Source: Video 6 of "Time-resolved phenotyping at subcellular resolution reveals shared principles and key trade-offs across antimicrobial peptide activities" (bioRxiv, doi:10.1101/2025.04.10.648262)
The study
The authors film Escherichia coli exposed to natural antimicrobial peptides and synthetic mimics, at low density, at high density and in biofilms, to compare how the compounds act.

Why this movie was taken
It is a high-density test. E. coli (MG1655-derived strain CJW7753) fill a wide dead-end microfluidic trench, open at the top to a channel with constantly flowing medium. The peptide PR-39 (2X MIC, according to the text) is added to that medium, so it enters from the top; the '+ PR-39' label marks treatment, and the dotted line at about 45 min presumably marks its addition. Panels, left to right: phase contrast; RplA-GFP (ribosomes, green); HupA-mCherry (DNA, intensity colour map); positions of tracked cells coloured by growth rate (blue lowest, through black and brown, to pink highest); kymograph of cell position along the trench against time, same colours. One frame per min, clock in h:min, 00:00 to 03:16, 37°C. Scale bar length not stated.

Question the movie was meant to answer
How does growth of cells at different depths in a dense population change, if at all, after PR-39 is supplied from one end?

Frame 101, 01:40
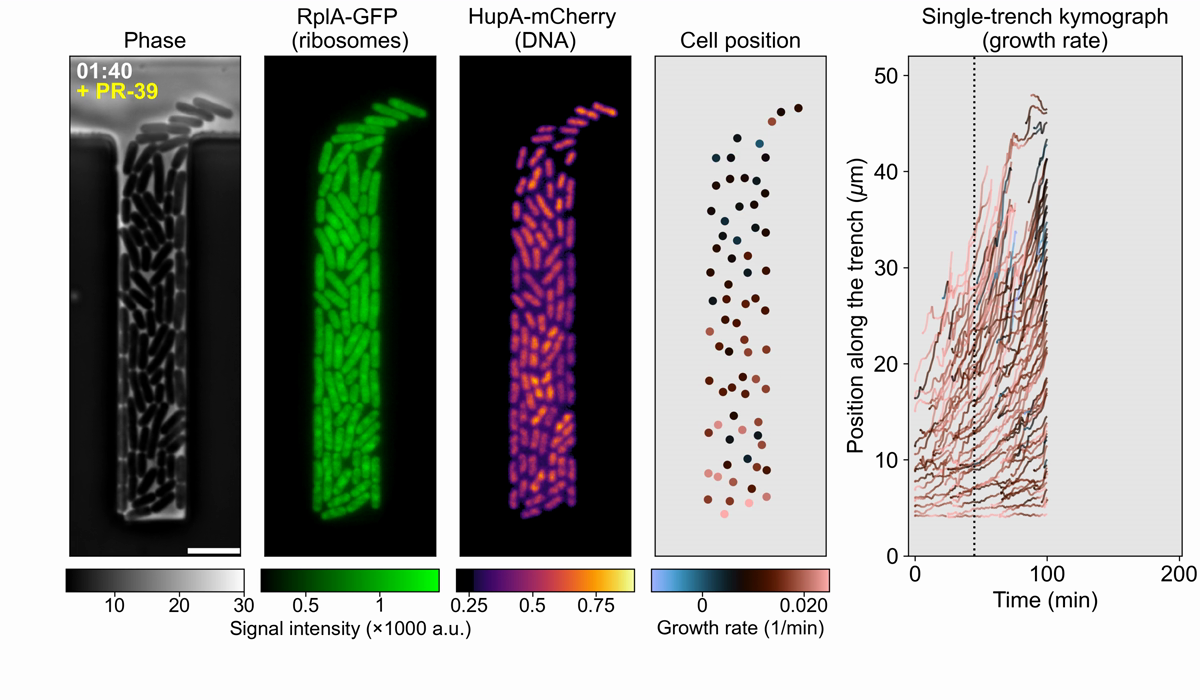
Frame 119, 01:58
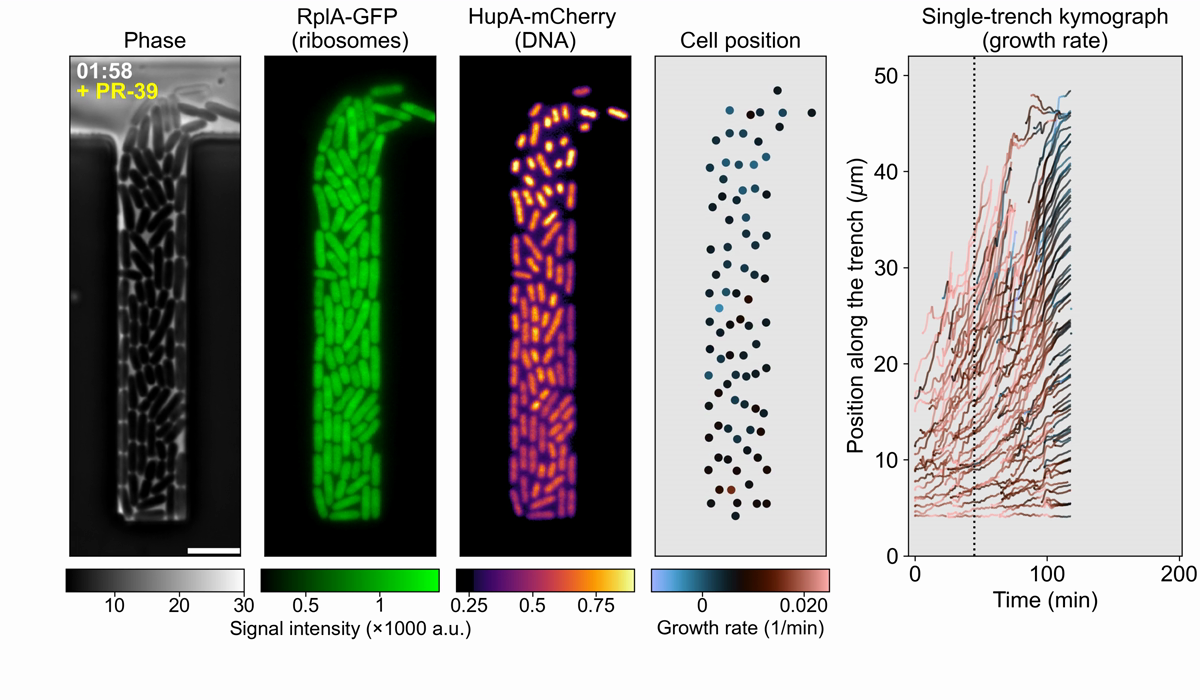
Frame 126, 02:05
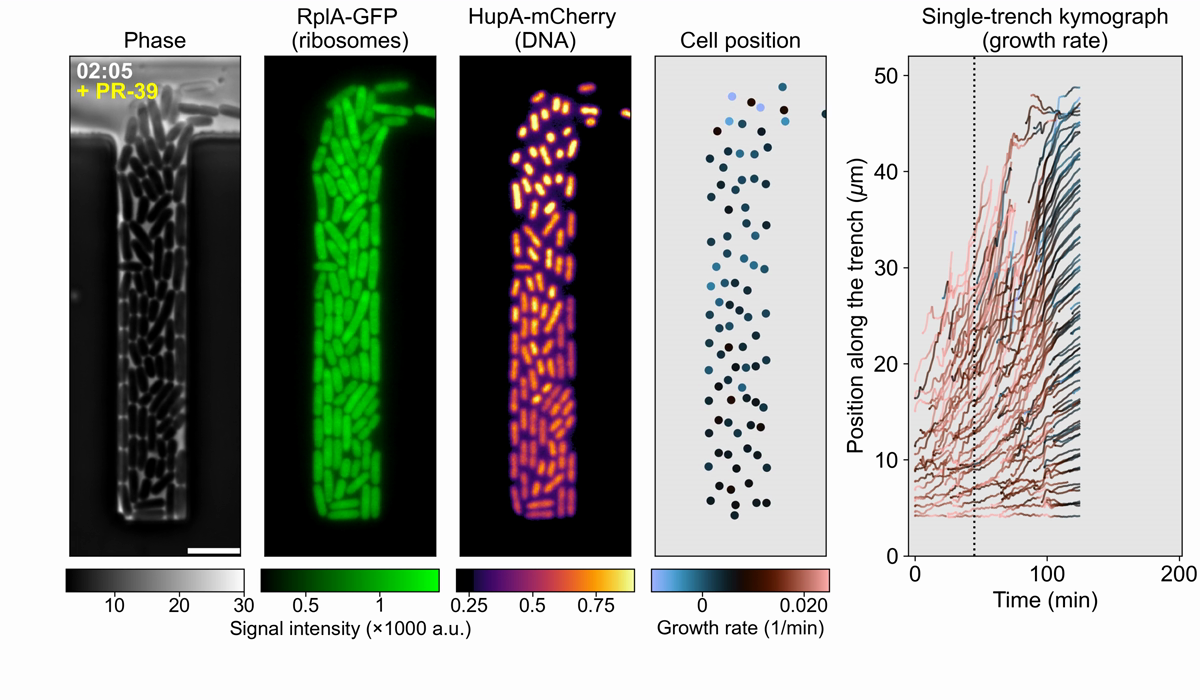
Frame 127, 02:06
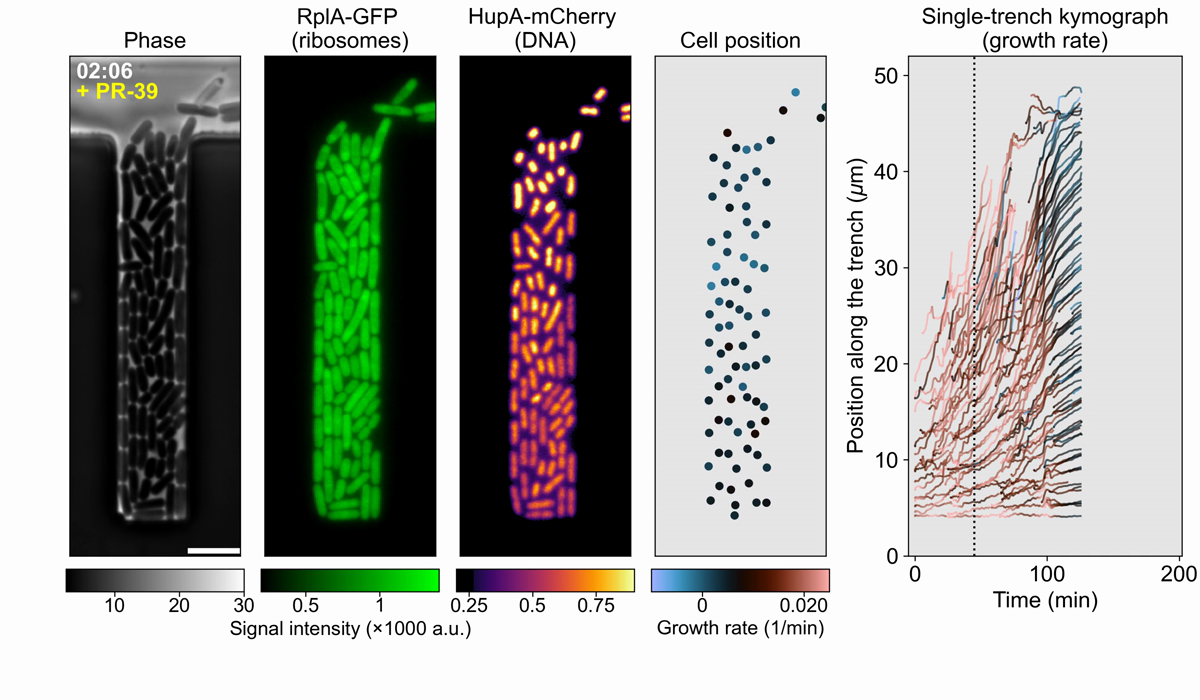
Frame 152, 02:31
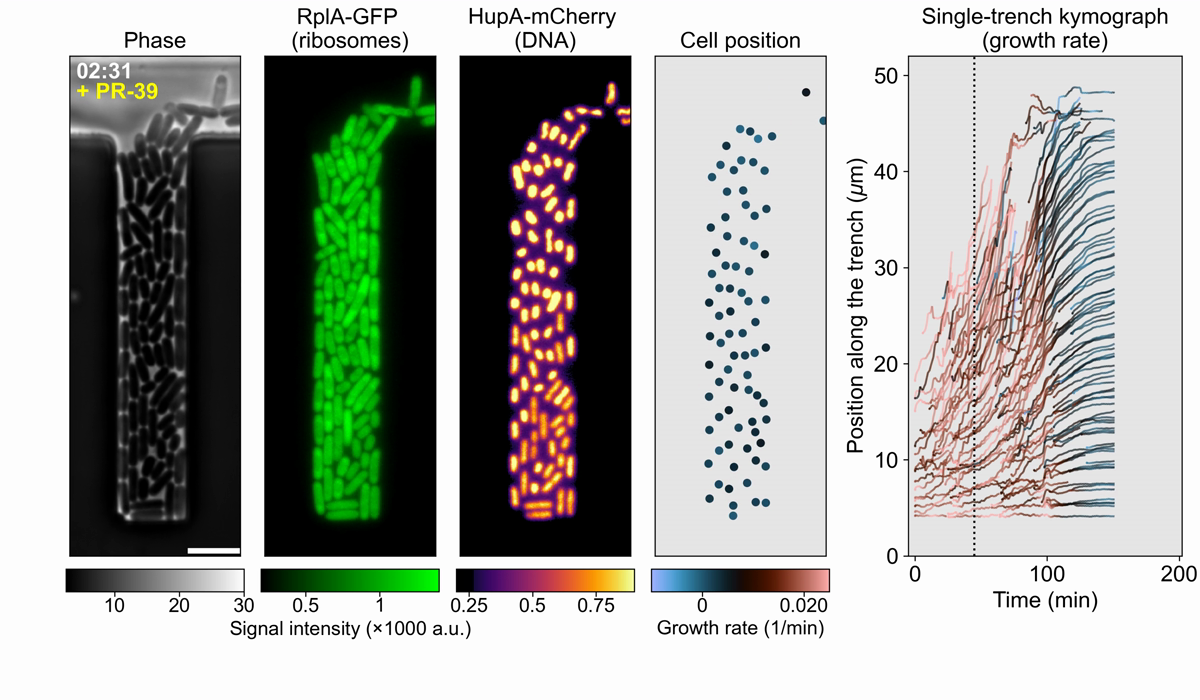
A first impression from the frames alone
DNA goes through expansion, compaction and re-expansion, each stage starting near the mouth and moving inward. HupA-marked nucleoids first lengthen and overlap smooth RplA (from about 01:30 outside), then become short and intense while RplA separates from DNA, then from about 02:40 the outer ones stretch out again and become uneven. One step could follow from a simple translation block; three ordered steps suggest at least two further processes, such as loss of polysomes, loss of membrane tethering, later RNA decay, an ionic or energy change, or recovery. Depth serves as a time axis, because deeper cells repeat the outer cells' earlier states.

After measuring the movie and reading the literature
Peptide-treated bacterial DNA spreads, shrinks, then spreads again
In one packed trench of E. coli given the peptide PR-39, DNA mixed with ribosomes, separated from them as it shrank, and mixed with them again in 21 of 50 tracked cells (16 of 25 in the outer half, 5 of 25 in the inner half, where filming probably stopped too early), while the cells did not grow again.

Two limits come first. The cause cannot be tested in this movie, and saturation inflates the DNA-length rise: saturated area grew in 18 of 26 re-mixing cells, and the brightest HupA core barely lengthened. The stronger evidence is where ribosomes lie relative to DNA.

I decoded HupA intensity, segmented cells on the ribosome signal and tracked them. Of 50 tracked cells, 36 mixed and then segregated, and 21 went on to mix again: 16 of 25 in the outer half, 5 of 25 in the inner half. Clipping HupA well below saturation does not change this: outer-half cells with positive correlation go from 4 of 20 at frame 141 to 24 of 25 at frame 195 at every clip level. DNA length re-expands by the set criterion in 21 of 25 outer and 2 of 25 inner cells. Only 1 of 50 cells lengthened by over 5%, so growth did not resume. Drift and focus are stable.

Segregation time rises 1.3 min per um of depth (rho 0.85, n=47). The intervals widen deeper in the trench, and aligning cells to their own growth slowdown tightened timing little (SD 20.8 to 17.3 min, n=20). Depth is therefore an imperfect clock. The third stage at depth was not filmed long enough.

The source paper contains part of this. It describes the first two stages for PR-39, and Fig. 3F plots the beginning of the third without comment, as Fig. S4 does for other proline-rich peptides. Trench figures plot growth, not nucleoids, for PR-39. What remains new is the second mixing reaching strongly positive values and its outer-to-inner order, in one trench. Video 4 shows only a faint upturn.

Mechanism is open. Rifampicin gives contraction then expansion as polysomes become subunits; chloramphenicol gives lasting compaction. That favours a slow change of ribosome state. Against it, PR-39 permeabilises inner membranes from about 75 min after addition (Fig. 1E, S3), overlapping the third stage's start. Ribosome signal and phase density stay level, more outer cells re-mixed than the roughly 40% permeabilised by then at low density, and Bac7 turns up strongly with little permeabilisation. These make leakage a less complete account but do not exclude it.

The first reader was right about the sequence; "all depths" and "at least two further processes" go beyond the evidence. The deciding experiment is a longer PR-39 record with a membrane-integrity marker, an RNA reporter and rifampicin and chloramphenicol controls.

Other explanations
- Delayed inner-membrane permeabilisation or ionic/energy collapse (about 40%). For: Fig. 1E shows PR-39 permeabilising cells from about 75 min after addition and about 60% by 200 min; Fig. S3B shows a PR-39 cell permeabilised about 150 min after addition. Outer-cell stage 3 starts about 85-100 min after addition, so timing overlaps. Against: I read roughly 40% permeabilised by 150 min in Fig. 1E, whereas 13/14 outermost cells had re-mixed; RplA-GFP and phase density stay level. Low density and trench may differ. Not excluded.
- Peptide binding changes ribosome or DNA affinity (about 8%). Labelled PR-39 follows ribosomes and avoids DNA (Fig. 4C-D). Not testable here.
- Recovery of translation (about 3%). Against: 1/50 cells lengthen; SCF goes positive, not back to the negative growing state; drug still flows.
- Loss of membrane tethering (about 1%): predicts contraction within minutes.
- Saturation, drift, focus or overlap (about 3%) for the second mixing, given the clip test (24/25 cells at every clip). For the size of the DNA-length rise alone, saturation remains a real contributor.

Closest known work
NEAREST OPENED: the source preprint (10.1101/2025.04.10.648262, also PMC13420454; read by DOI at passages). Same peptide and strain; stages 1-2 described, start of stage 3 plotted. Left as new: the second mixing going to strongly positive SCF (26/50 cells), and its outer-to-inner order in one dense trench.
- PMC4488752 (opened at passages): rifampicin contracts nucleoids within minutes, then expands them with ribosome mixing; chloramphenicol keeps them compact. Same late step; differs in having no first expansion, being faster, and using no peptide.
- PMC12009437 (opened at passages): confirms both drug effects in fixed cells; no peptide.
- PMC6338858 (opened at passages): LL-37 expands the nucleoid somewhat and increases DNA-ribosome mixing, with membrane permeabilisation; one step.
- PMC12187137 and PMC11723945: not opened, abstracts only; leads.

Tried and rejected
- First HupA crop was one pixel too narrow and crashed; panels re-cropped at measured edges.
- Absolute-threshold HupA length as the main measure: follows brightness, and gives opposite pictures at 180 and 220.
- Single-cell first-peak times in outer cells: tracks often start after the peak; segmentation-free waves used.
- Wilcoxon of end against chosen minimum: biased, not used.
- Depth as a pure time axis: rejected, intervals lengthen with depth.
- Growth-halving alignment: run, helped little (SD 20.8 to 17.3 min, n=20).
- Earlier statement that most aligned tracks share the sequence: replaced by counts (21/50 all three).
- Earlier 25% for membrane failure: raised to 40% after opening Fig. 1E and S3.
- Tac1 trench as a clean negative control: not clean.

